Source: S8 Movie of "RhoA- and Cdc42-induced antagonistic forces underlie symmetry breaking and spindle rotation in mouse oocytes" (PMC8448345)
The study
The authors film living mouse oocytes, arrested in metaphase II and then activated without sperm by a brief ethanol treatment, to ask how the spindle and chromosomes are positioned relative to the cell cortex during the second meiotic division. They combine imaging, inhibitors, dominant negative proteins and numerical modelling.

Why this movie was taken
To follow cortical F-actin and chromosomes live in the same cell, complementing fixed and stained oocytes. It shows one activated oocyte, with no inhibitor mentioned, injected with cRNAs for two markers: eGFP-UtrCH (green), which labels F-actin, and H2B-mCherry (yellow), which labels DNA. Single panel with both channels merged. Each frame is a maximum projection of 20 confocal planes (3.2 µm apart, 20× objective, 37°C), one frame every 2 min, with the printed clock running from 0 to 58 min. What event the clock's zero marks is not stated in the caption. Scale bar 10 µm.

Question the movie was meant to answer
How do the distribution and level of cortical F-actin change over time after activation, and how do they relate to where the chromosomes are?

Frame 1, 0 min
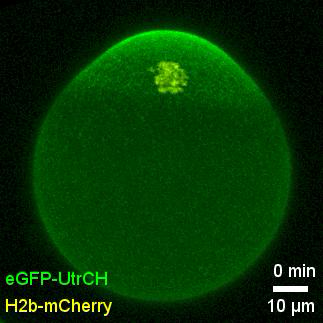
The mouse oocyte, about 75 µm across, is arrested at metaphase II until fertilisation, or here ethanol, raises calcium. That activates APC/C, which destroys securin and cyclin B so that sister chromatids separate. The division must be very unequal: one chromatid set goes into a tiny second polar body and the other stays in the egg. This depends on a spindle held beside the cortex, and in other work it lies parallel to the surface in metaphase and rotates after anaphase begins. Other work also shows that chromatin sets up a Ran-GTP gradient that acts through Cdc42, N-WASP and Arp2/3 to build an actin cap, while actin-driven streaming helps keep the spindle there. The movie asks whether cortical F-actin follows the chromosomes as they separate and move.

At clock zero the oocyte is already polarised. UtrCH reports a single broad F-actin cap over a bulging cortex directly above the chromosomes, with much weaker cortical actin elsewhere. H2B marks one cluster about 9 µm wide, with no two clearly separated sets. It is probably a metaphase plate seen obliquely, or very early anaphase; the projection hides its tilt and true depth, and the spindle is unlabelled. No polar body or furrow is visible.

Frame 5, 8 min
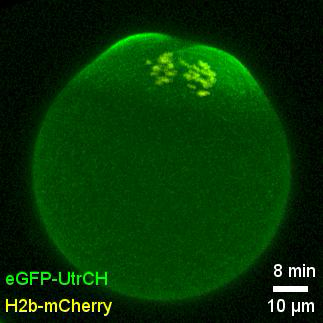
The oocyte has gone through anaphase II and begun furrowing, so at clock zero it was at or just before anaphase onset. The H2B cluster loosens by 2 min, becomes two-lobed by 4 min and forms two sets by 6 min. They are now roughly 11 µm apart, separating more slowly, consistent with cohesin cleavage followed by spindle-driven separation. Both sets still lie near the cortex and are separated mainly along it in projection, so neither has clearly won the polar body position.

The single actin cap has resolved into two UtrCH-rich bulges, one over each set, with a weaker-actin cleft between them. This fits each chromatin mass sustaining its own cap through Ran-GTP, while the cortex between them loses that signal. The cleft is probably a furrow triggered by the central spindle through RhoA and myosin II, which are not imaged here. It indents only on the spindle side, flattening at 6 min and notching by 8 min.

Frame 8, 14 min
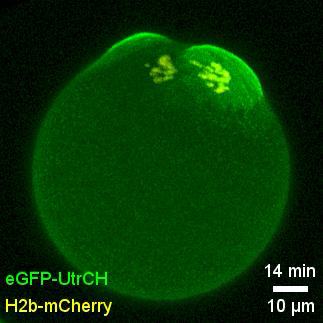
The oocyte begins to break the symmetry between its two chromatid sets, and the set in the rounder, actin-richer bulge is now the likelier polar body set. The sets move from about 11 to 15 µm apart at a steady 0.7 µm per minute, almost entirely because this set moves while its sister stays nearly still. Most of that movement runs along the cortex, with only about 2 µm outward, and the line joining the sets turns by only about 5°. Anaphase B elongation therefore explains most of it, and spindle rotation has barely started, unless the unlabelled spindle is tilting out of the projection plane. The sister set has looked dimmer in H2B since the two separated and does not dim further, so brightness gives no sign that it is sinking yet.

Cortical F-actin diverges in step. UtrCH strengthens over the advancing set, with streaks and haze filling its bulge and a shoulder forming on its far flank. The other cap keeps its peak UtrCH but narrows, and actin beneath it fades, perhaps because less cortex now lies within reach of its chromatin's Ran-GTP signal. The cleft deepens modestly, so furrowing continues without visible closure. One chromosome trails from the advancing set toward the cleft.

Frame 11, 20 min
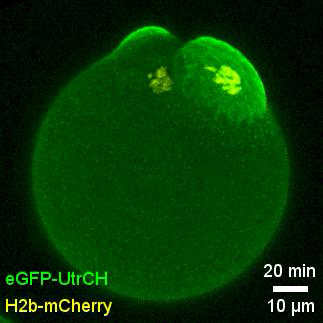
The oocyte now commits to its asymmetry: one chromatid set keeps moving outward while its sister withdraws into the egg. The sets move from about 15 to 19 µm apart. The sister holds until 16 min, then sinks about 3 µm inward in 4 min, and the outer set makes its largest step, about 1.6 µm, in the same 16 to 18 min interval. The line joining them, nearly fixed until then, turns about 10° in those 4 min. Spindle rotation therefore starts abruptly here, on top of continuing anaphase B elongation; the paired timing fits one linked spindle turning, although microtubules are not imaged.

UtrCH strengthens modestly across the face of the dome over the outer set, with a streaked lower border; in projection this is probably dome cortex seen face-on as well as internal actin. The dome now stands out from the egg on its far flank too, but the cortex below that step has moved in by less than 0.5 µm, so furrowing is still essentially one-sided, at the sharpening cleft.

The sister's cap persists at almost full peak intensity although its chromatin is now about 15 µm away, and its bulge becomes narrower and about 2 µm taller. Probably actin outlasts the fading Ran-GTP signal, while cortical contraction, not chromatin, pushes that bulge out.

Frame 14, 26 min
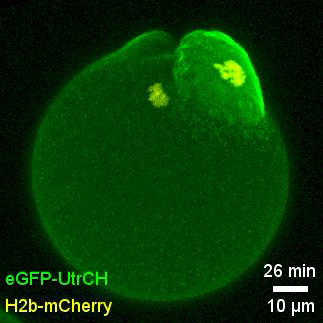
The oocyte resolves the contest between its two caps: the cortex abandoned by the inner chromatid set loses its actin and then begins to relax. The abandoned cap's UtrCH drops most sharply between 20 and 22 min, while its bulge is still reaching its greatest height. By 26 min the cap's excess over ordinary cortex has halved, and the bulge has lowered about 2 µm. Actin loss thus comes just before the bulge subsides, which supports actin outlasting the Ran-GTP signal and contractile pressure easing as it goes.

The spindle axis keeps turning, by about 15° in projection. The inner set sinks about 4 µm deeper at a fairly steady pace, while the outer set moves about 2 µm outward with its rising dome and edges closer to the dome's surface, widening the gap from about 19 to 22 µm.

The outer dome keeps a strong UtrCH rim, especially on its far flank. Its cleft-side wall wrinkles, and a faint actin line extends from the cleft under the waning bulge, probably cortex folding as the furrow tightens; closure is not visible.

Both sets become more compact and brighter in H2B, and the trailing chromosome draws in, suggesting late anaphase to telophase. The inner set narrows from a rosette towards a bar, by compaction or by turning edge-on.

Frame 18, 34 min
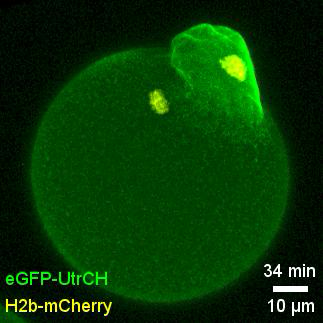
The oocyte flattens the bulge over its retained chromatids and becomes a round egg with one protruding actin dome. The abandoned bulge drops about 5 µm, fastest between 28 and 30 min, and is gone by 32 min. UtrCH there falls to a faint residue, about a fifth of the original cap's excess over ordinary cortex, so the cap is largely but not completely dismantled. The polar body dome rises almost 2 µm, in small steps spread over 28 to 34 min. Cytoplasm displaced as one bulge collapses may help inflate the other, though flow is not imaged and the dome rises more gradually than the bulge falls.

The chromatid sets separate only from about 22 to 24 µm, at roughly 0.2 µm per minute, and their axis turns only about 8°, so both anaphase B and rotation are slowing without stopping as the sets compact. The brightest UtrCH stays on the flank closest to the outer set, supporting local chromatin signalling.

The furrow now undercuts the dome: its cleft-side actin wall smooths and extends diagonally inward from 32 min. The dome crest creases, probably as its cortex contracts. The base still looks broad, with no visible closure.

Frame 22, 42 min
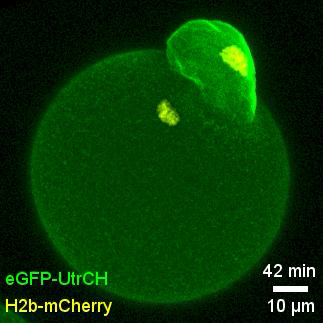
The oocyte swings its division axis faster again while pinching the polar body's base from both sides. The line joining the chromatid sets, which had slowed its turning, rotates another 15° or so in projection, most of it after 36 min. The gap widens only from about 24 to 25 µm, so elongation is slow and most of the movement is rotation. The retained set moves about 4 µm deeper and towards the base, while its sister rises about 2 µm. This fits a linked spindle still turning, perhaps steered as the ring gathers its midzone. The spindle is unlabelled, and tilting of the whole dome may contribute.

The cleft-side wall, intermittently UtrCH-rich, reaches about 3 µm further in. The far flank stays nearly straight until 40 min, then curves inward by 42 min, so ingression is uneven but now comes from both sides. In other work the furrow likewise starts on one side and becomes bilateral only after the spindle rotates (PMC3179692). The visible base narrows from roughly 22 to 18 µm, without closure.

The dome rounds and its crest smooths. UtrCH stays strongest beside the outer set. Over the inner set no cap returns, and only the faint residue of the old one persists, as expected if cortical actin requires nearby chromatin.

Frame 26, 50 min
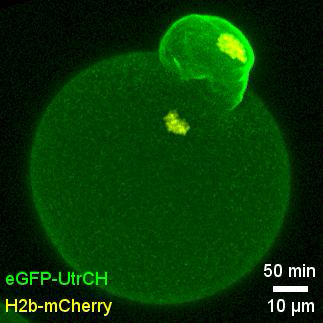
The oocyte now pinches the polar body mainly from the far side, and the dome becomes a rounded body on a narrowing stalk. The far flank, nearly straight before, kinks just below the outer chromatid set from 46 min, with UtrCH-rich folds running inward. By 50 min its lower end has curved about 6 µm inward, while the cleft-side wall bends to form the dome's underside. The visible base narrows from roughly 18 to 11 µm, as expected if a contractile ring is gathering the cortex, but it has not visibly closed.

The chromatid axis turns another 15° or so towards the stalk, and the gap grows from about 25 to 27 µm, about twice as fast as in the previous 8 min. Either elongation picks up again, or a tilted spindle is swinging into the projection plane. The dome also pivots over the cleft, so part of the turn is probably passive.

UtrCH stays strong around the dome, especially beside its chromatin. Over the deeper set the last residue of the old cap fades to near the ordinary cortical level by 48 to 50 min.

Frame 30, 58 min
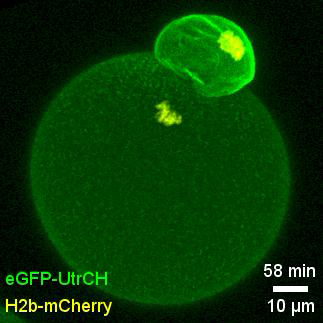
The oocyte now gathers the polar body's remaining base beneath it, and the actin outline appears continuous in projection. A thin UtrCH-rich underside joins the far flank to the cleft side by 52 min. The low lobe it encloses then rounds and lifts almost 3 µm more by 58 min. This fits near-complete ring closure, but the projection could hide an open bridge, so abscission is not shown. A bright actin bar on the underside turns by about 45° until it lies close to midway between the chromatid sets and roughly across their axis; it is probably the residual ring seen edge-on, or a cortical fold.

The gap stays near 27 µm, so elongation has paused. The outer set holds still while the retained set, nearly steady until 54 min, swings about 3 µm, roughly 2 µm of it back toward the surface. Because the gap does not change, the axis pivots about the outer set and undoes about 8° of its earlier turn, in the same sense as the bar. A persistent midzone bridge could couple the chromatids to the shifting base, but it is not imaged here.

Dense F-actin remains around the polar body, and no cap returns over the retained chromatin, which becomes irregular without visibly forming a pronucleus.

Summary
A mouse egg divides very unequally by turning a spindle that lies beside its cortex, so that only one chromatid set ends up in the polar body. In other work, chromatin signals through Ran-GTP and Cdc42 to build cortical actin nearby (PMC3690527). Here, one broad F-actin cap covers a single chromatin cluster at 0 min. The sister sets separate by 6 min, and by 8 min each lies under its own UtrCH-rich bulge, with a cleft between them. Up to 16 min they separate mainly along the cortex. The sister then sinks inward, and the chromatid axis turns by about 65° in projection up to 52 min, slowing around 28 to 36 min. The abandoned cap loses actin sharply from 20 to 22 min, its bulge peaks near 22 min and is gone by 32 min. The remaining dome is undercut first from the cleft and later from its far flank, as the gap reaches about 27 µm. By 58 min an actin-rich polar body appears enclosed, though abscission is not shown. The spindle, Ran-GTP and myosin II were not imaged.

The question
Cortical F-actin goes from one cap (0 min) to two (8 to 14 min) and then to one. It strengthens over the outward set. Over the retained set it keeps full peak intensity until about 20 min, loses half its excess over ordinary cortex by 26 min, leaves a residue of about a fifth at 32 min and is near ordinary by about 48 to 50 min. The polar body cortex stays actin-rich to 58 min, and no cap returns over the deeper chromatin. F-actin therefore follows chromatin near the cortex, but with a delay: the abandoned cap starts to fade about 4 min after its chromatin begins to sink. Fixed oocytes in other work show the same two-to-one sequence for N-WASP and F-actin (PMC3690527). The movie answers clearly for distribution in this cell, but only partly for level, because brightness is projected and saturates in parts of the dome. It shows correlation; it does not show that chromatin causes the caps, or that actin moves chromosomes.

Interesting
1. The abandoned bulge grows narrower and taller until 22 min while its chromatin retreats, then collapses just after its actin drops. This order suggests that cap actin and contraction hold the bulge up. The polar body dome rises gradually from about 18 to 44 min, so a direct transfer of cytoplasm during the collapse (28 to 30 min) is only a guess. Test: track cytoplasmic particles and myosin II, and ablate one cortex.

2. Furrowing is lopsided: the cleft forms by 8 min, but the far flank curves inward only from about 42 min, after most of the turn. Other work also reports a one-sided furrow that becomes bilateral after spindle rotation, because the midzone acts only at short range (PMC3179692); dense cap actin might also resist ingression. I am fairly confident of the order, though one projected view could mislead. Test: image RhoA activity, anillin and microtubules in 3D.

3. The retained set reverses after 54 min, swinging about 3 µm at a constant gap as an actin bar turns across the chromatid axis. A persistent midzone may link it to the closing base; another oocyte of this study, with labelled microtubules, keeps such a narrow bridge after rotation. Confidence is low. Test: label tubulin, then cut the midzone by laser.

